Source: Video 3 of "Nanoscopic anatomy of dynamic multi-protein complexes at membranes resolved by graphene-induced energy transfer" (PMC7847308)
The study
The authors use graphene, which quenches nearby fluorophores more strongly the closer they are (working range about 25 nm), to measure how high parts of purified yeast vesicle-tethering proteins sit above an artificial membrane. This is a cell-free reconstitution.

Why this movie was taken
It is part of the single-molecule experiments. HOPS, a six-subunit yeast tethering complex, carries yEGFP on its Vps33 subunit and is bound to the membrane through the prenylated, GTP-loaded Rab GTPase Ypt7. A very low concentration (50 pM) of anti-GFP nanobody carrying the dye Dy647 labels only some complexes; bright spots are individual labelled complexes. Left panel: lipid bilayer on glass (no graphene). Right panel: lipid monolayer on graphene. Both were imaged under the same conditions by TIRF microscopy, with oxygen scavenger, at 32 ms exposure, about 30 frames per second. The printed clock runs from 0.000 to 31.968 s. Scale bar 2 µm.

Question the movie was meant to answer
How does the fluorescence of individual labelled HOPS complexes behave over time on graphene compared with glass?

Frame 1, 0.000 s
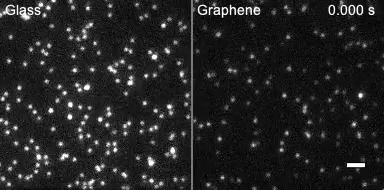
HOPS is the tether that, in yeast, captures membranes at the vacuole before fusion. Known work places Ypt7-binding sites on its Vps39 and Vps41 subunits, while Vps33, an SM protein, helps SNAREs assemble, so the height and mobility of Vps33 above the membrane bear on how HOPS hands over from tethering to fusion. Here purified HOPS is held by prenylated Ypt7-GTP, and a Dy647 nanobody on the yEGFP of Vps33 marks a sparse subset of complexes. Graphene drains energy from the dye more strongly the nearer Vps33 comes, so a complex that bends or tilts should change brightness, whereas on glass its emission should depend mainly on the dye itself.

At the start, complexes on both supports are sparse enough to stand apart as diffraction-limited spots. Those on glass are mostly bright, and the few brightest are probably two or more labelled complexes too close to resolve. On graphene most are dimmer, as expected if Vps33 lies within quenching range, yet they remain detectable, so the dye is not fully quenched. Their uneven brightness may reflect different heights, though dye orientation or overlap could contribute. Fewer spots appear there, either because fewer complexes are labelled or because the lowest are too quenched to detect. One frame cannot yet show motion.

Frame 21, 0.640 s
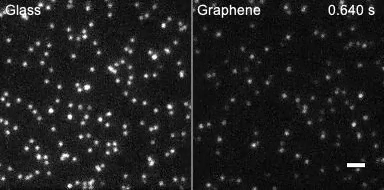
HOPS mostly stays put on both supports over this first 0.64 s, although a lone prenylated Rab in a fluid bilayer would typically move about a micrometre or more. In the same study's FRAP movies on glass, Ypt7 alone makes good about four-fifths of its bleached signal in some 70 s, but only about a quarter when HOPS is bound. So HOPS itself, probably through several Ypt7 or lipid contacts, is likelier to hold these complexes than a frozen patch of membrane.

On glass, most complexes emit steadily until they change abruptly. About 15 vanish, and one very bright spot drops early to ordinary brightness and then holds, supporting the earlier guess that the brightest contain more than one dye. Photobleaching is the likeliest cause of losses, though detachment would look the same. One complex is mobile: near 0.3 s it leaves its site and lights an empty one about 0.6 µm away.

On graphene, some complexes brighten and dim repeatedly without moving; one dims, recovers and dims again. Vertical movement of Vps33 could do this, but photon noise weighs more on dim spots, and blinking remains possible.

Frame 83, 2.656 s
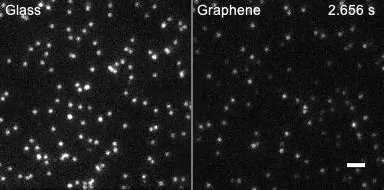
Labelled HOPS complexes on glass keep dropping out one at a time while nearly all their neighbours stay fixed and constant, as expected if each dye emits steadily until it photobleaches. A bright complex falls in one step to ordinary brightness and then holds, probably losing one of two dyes. Another falls to a faint level without vanishing, which could be a dim dye state or a weaker unresolved neighbour. One site goes dark near 1.6 s just as an equally bright spot lights about 0.6 µm away and stays, so one complex probably hopped; two unrelated dyes switching together is less likely.

On graphene, changes go both ways at fixed sites. Several complexes fade, a few faint ones brighten, and one that was dark for about a second flares for roughly 0.3 s, near 1.5-1.8 s, then goes dark again. Irreversible bleaching cannot explain the recoveries. Vertical movement of Vps33 could, but blinking and reorientation of the dye remain possible.

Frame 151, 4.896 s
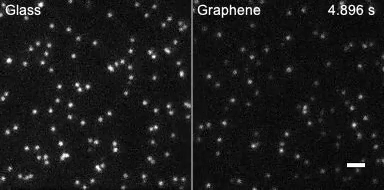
On glass, labelled HOPS complexes keep stepping down at fixed sites. Three of the brightest fall to the level of their single neighbours at separate times, roughly 3.0-3.4, 3.8-4.2 and 4.6-4.9 s, then show no further drop. This fits two dyes within one unresolved spot bleaching independently. About 24 complexes vanish outright, thinning the population noticeably. One complex instead dims to roughly a third from about 2.8 to 3.5 s, partly recovers, and jumps to full brightness near 4.9 s. Reversible dimming and upward steps therefore occur without graphene and do not by themselves prove movement of Vps33.

On graphene, only about eight complexes are lost, and the summed signal falls by about 3%, against about 20% on glass, because others brighten in place. One faint complex rises three- to fourfold between about 3.8 and 4.4 s and stays up, while one that was steady to 4.2 s is gone by 4.6 s. Quenching shortens the excited state, which in another bilayer system slowed bleaching (PMC8672140) and may help preserve these dyes. The lasting gain could reflect Vps33 settling higher, but new binding or dye recovery would look alike.

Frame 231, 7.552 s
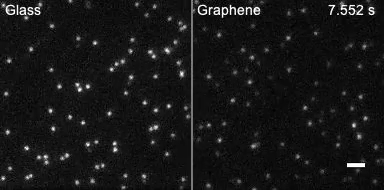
Labelled HOPS complexes on glass are now being lost quickly: roughly a quarter go dark over these 2.7 s, one by one, while the survivors keep their places and mostly their brightness. Several bright spots fall to the single-complex level by about 5.4-6.7 s and hold there, again as expected for two dyes bleaching independently. One complex dims by about a fifth near 6.2-6.9 s and recovers by about 7.1-7.3 s, so reversible dimming also occurs without graphene and must be discounted before flicker is assigned to Vps33. The complex that hopped at 1.6 s seems to move again: near 6.9 s its site goes dark as an equally bright spot lights about 0.5 µm away.

On graphene, fewer complexes disappear, about a tenth. Two in a small group are lost by 6.7 and 7.1 s, but another fades, returns near 6.7 s and fades again, and two faint ones end clearly brighter. Slower bleaching under quenching fits this better survival. Changing Vps33 height could explain the reversals, with dye blinking still a rival.

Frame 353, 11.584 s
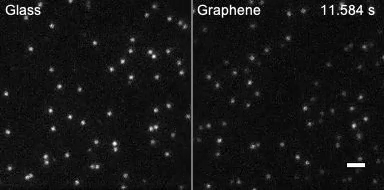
One HOPS complex on glass, the one that hopped before, keeps moving. It shifts about 0.6 µm near 9.1 s and pauses beside a faint fixed complex. It probably then jumps about 1.2 µm near 9.8 s, although another complex about 1.4 µm away vanishes at the same moment and could be the source. The spot shifts a further 0.7 µm near 10.6 s. Another complex wanders about 0.4 µm and partly returns. Brief release and recapture by Ypt7 could produce such pauses. Most complexes remain fixed and disappear one by one, and two very bright spots drop to the single level by 8.9 and 9.6 s, again fitting independent bleaching. One steady complex goes fully dark for about 0.3 s from 9.0 s and returns at its old site and brightness, so complete dark spells do not need graphene.

On graphene, several complexes are also lost over these 4 s, so quenching does not make them permanent. Others change reversibly in place: one dims by 8.9 s and gradually regains much of its brightness, while a faint one brightens by 8.2 s and stays up. Vertical movement of Vps33 could cause this, but dye dark states remain possible.

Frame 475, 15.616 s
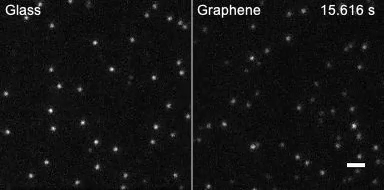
Labelled HOPS complexes on glass drop out quickly again: about a third, some 20, go dark over these 4 s, most between 11.6 and 13.6 s. One bright loss exposes two faint neighbours that persist, so dim residues can be separate labelled complexes rather than a dim dye state. A wanderer shifts about 0.3 µm by 13.6 s and then holds, probably recaptured by Ypt7. Another fixed complex, dimmed by about a third, regains its earlier full brightness near 12.9 s and dims again by 14.2 s, so switching between two levels happens without graphene. An empty site lights at 13.5 s and stays lit, through binding or dye recovery.

On graphene, losses are now common too, about 15 complexes or a fifth, so slower bleaching offers only partial protection. Yet two faint ones brighten by 12.9 s and stay up. Slow rises could report Vps33 lifting from the membrane, though new binding, dye recovery or a dye state change remain possible. One complex vanishes by 14.9 s and a spot lights about 0.7 µm away at 15.6 s. This is not a hop: that second site had already flashed repeatedly while the first complex was still shining.

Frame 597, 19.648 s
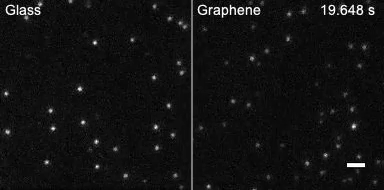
Several HOPS complexes report reversible changes on graphene without leaving their Ypt7-held sites. One nearly fades at 16.3 s, stays weak to 17.0 s and is bright again from 18.3 s. The site that flashed at 15.6 s is dark within about 0.1 s, flashes briefly near 18.2 s and again for about 0.4 s from 19.0 s. HOPS tilting so that Vps33 nears and leaves the graphene could explain both, but near-complete dark periods broken by flashes of a few tenths of a second suit dye blinking at least as well. One complex lights an empty site by 19.0 s and stays. About ten others are lost, and the brightest spot of a pair goes out by 16.3 s, leaving its fainter neighbour.

On glass, about eleven complexes go dark at scattered times, consistent with independent photobleaching. One keeps its brightness while moving roughly 0.5 µm by 16.3 s, pausing, then moving about 0.4 µm by 18.3 s, strengthening the case for brief release and recapture. Another brightens in place by 19.0 s, a reminder that gains do not require a height change.

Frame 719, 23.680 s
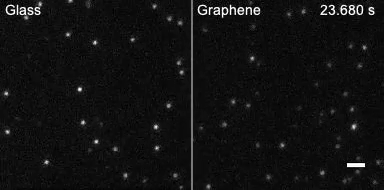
Vps33 on graphene gives its clearest reversible signals so far. One bright, fixed HOPS complex goes fully dark for about half a second near 23.0 s and is back at its old brightness by 23.7 s. Another weakens sharply at 21.0 s and recovers by 22.3 s. Two faint complexes end much brighter: one has risen by 21.0 s and fluctuates, the other climbs more gradually. Graded rises in place suit Vps33 lifting away from the graphene, whereas the full dark spell suits a dye dark state at least as well, since a complex on glass did the same. About five complexes are lost, and the two brightest late losses, near 21.4 and 22.2 s, go in a single step after fluctuating around an unchanged level. Single-step loss fits one dye bleaching rather than Vps33 sinking slowly.

On glass, most labelled complexes hold nearly steady, and six vanish abruptly, four of them by about 21 s, as photobleaching predicts. Another flickers down twice for about 0.1 s, near 20.7 and 21.6 s, and survives. A complex lights an empty site by 20.3 s and stays, through binding or dye recovery. A weak, blurred spot at 23.0 s is gone by 23.7 s, possibly a molecule only briefly captured.

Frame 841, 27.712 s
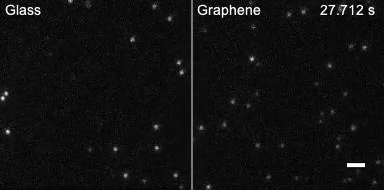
Vps33 on graphene again gives changes in both directions without its HOPS complex moving. One complex is faintest at 25.1 s, peaks at 26.4 s and then stays brighter than it began. Another fades by 24.4 s, flares at 26.4 s and falls back, and a third nearly disappears by 27.1 s but is visible again at 27.7 s. One bright complex instead weakens over several seconds and persists at a low level. These intermediate levels suit Vps33 rising from or settling toward the graphene, with dye states still a rival. The brightest complex holds to 27.1 s and is at ordinary brightness by 27.7 s, which could be either a height change or loss of one of two dyes. At least three others are lost.

On glass, about ten complexes go dark one after another, most after holding steady, as photobleaching predicts; the survivors mostly keep their level. A bright complex lights about 0.7 µm from a fixed neighbour by 27.7 s, through binding, arrival from outside the field or dye recovery.

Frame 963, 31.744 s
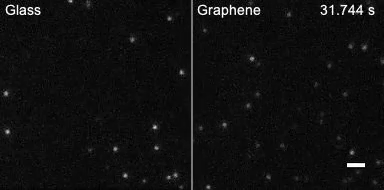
One HOPS complex on graphene visibly moves and brightens as it does so. It lights near 28.0 s, flickers in place for 2 s, roughly doubles in brightness at about 30.1 s, then travels some 0.9 µm by 30.4 s, passing through positions in between, and holds still at the higher level. A complex losing one of its Ypt7 contacts could both lift Vps33 and become free to diffuse until recaptured; a different lipid or graphene patch under the new site is an alternative.

At another site, dark at first, a complex is faint at 29.7 s, bright at 30.4 s, faint at 31.1 s and gone by 31.7 s, all in one place. Vps33 lifting briefly out of deep quenching fits, but so does short-lived binding or a dye dark state. A fixed complex dims by 29.7 s, recovers by 30.4 s and dims again.

About six other complexes are lost on graphene and three abruptly on glass, a similar fraction of those left, so this interval does not show the better survival suggested earlier. Most complexes on glass stay steady and fixed, and one lights and persists from 31.1 s.

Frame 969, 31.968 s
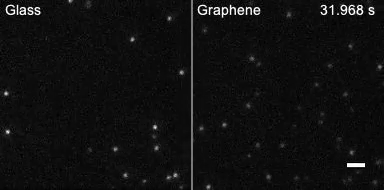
One HOPS complex on graphene is mobile. It sits at the very edge of the field at 31.744 and 31.808 s, then moves about 0.7 µm by 31.904 s and a further 1.2 µm by 31.968 s, staying bright. Steps of that size in 64 ms suit free diffusion on a fluid lipid layer, so the monolayer on graphene is probably not frozen, and this complex may be held by one Ypt7 or few. A labelled molecule not bound through Ypt7 is also possible. Its lasting brightness suggests the dye kept a similar height while moving. Another complex on graphene goes dark by 31.808 s and stays dark, through bleaching, detachment or deep quenching.

On glass, the established complexes hold their places and brightness; a faint spot between two of them in the last frame is too brief to interpret.

The recording ends with about a tenth of the starting number visible on glass but about a third on graphene, reversing the order at the start. Over the whole movie, then, survival is better on graphene, despite the similar losses in the last interval, as slower bleaching under quenching predicts; new binding may contribute.

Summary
HOPS tethers membranes for fusion at the yeast vacuole. Here prenylated Ypt7-GTP holds it on a lipid layer, and a Dy647 nanobody reports Vps33, which dims as it approaches graphene. At 0 s about 160 spots are visible on glass and 100 on graphene, where the typical complex is about half as bright, so Vps33 probably lies within quenching range.

Most complexes stay fixed on both supports. HOPS itself seems to hold them: in the same study's FRAP movies, Ypt7 alone is largely mobile on glass but mostly immobile with HOPS bound. On glass complexes mostly emit steadily, then vanish abruptly. Several very bright spots first drop to the single-complex level (3.0-9.6 s), fitting two dyes bleaching independently. About a third are gone by 4.9 s, half by about 7.5 s, and about a tenth of the starting number is visible at 31.968 s.

On graphene, fixed complexes more often dim and recover (near 18.3, 22.3 and 30.4 s), flash (near 1.7 and 19.2 s) or rise (3.8-4.4 s). Half are gone only by about 16 s, and roughly a third of the starting number is visible at the end.

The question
The movie answers this partly. On glass, individual complexes typically hold one brightness to within about 3% until a one- or two-step loss. On graphene they are dimmer, typically vary by about 9%, of which about 6% is photon noise, and drop to half and recover about five times as often. Final losses are abrupt on both supports, as single dyes bleaching predicts.

The contrast is visible, but its cause is not settled. Noise alone does not explain the deep reversals, because an equally faint complex on glass stays steady from 11 s to the end. Changes in Vps33 height would explain graded changes. Later cryo-EM found Vps33 firmly attached to the HOPS core, with flexibility at the Ypt7-binding ends (PMC9592082), so tilting of the whole complex is likelier than bending of Vps33 alone. Dyes can also blink, and glass shows a full dark spell (9.0-9.3 s), a deep dimming (2.8-3.5 s) and two-level switching (12.9-14.2 s). Control dyes on a rigid standard are needed.

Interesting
1. Labelled complexes survive about twice as long on graphene. Quenching probably shortens the excited state and slows bleaching, as a quencher did for another dye in a bilayer (PMC8672140), though new binding may contribute. I am confident of the difference, less of its cause. Test: count bleaching per laser dose without free nanobody, with lifetimes.

2. One graphene complex doubles in brightness, then moves 0.9 µm and stays bright (30.1-30.4 s), while others remain faint and fixed throughout. HOPS held by both Rab-binding ends might keep Vps33 low and immobile, and losing one contact might free and raise it. Confidence is low: this is one case, and local variation in the support could explain it. Test: remove the Ypt7-binding site on Vps39 or Vps41 and measure brightness and mobility together.

3. A few complexes on glass hop about 0.4-0.7 µm and pause: one at 1.6, 6.9 and 9.1 s, another at 15.7 and 18.1 s. The old site usually goes dark as an equally bright spot lights, far more often than chance predicts. HOPS might release and be recaptured by Ypt7. Confidence is high for movement, low for mechanism. Test: track complexes at varied Ypt7 density.

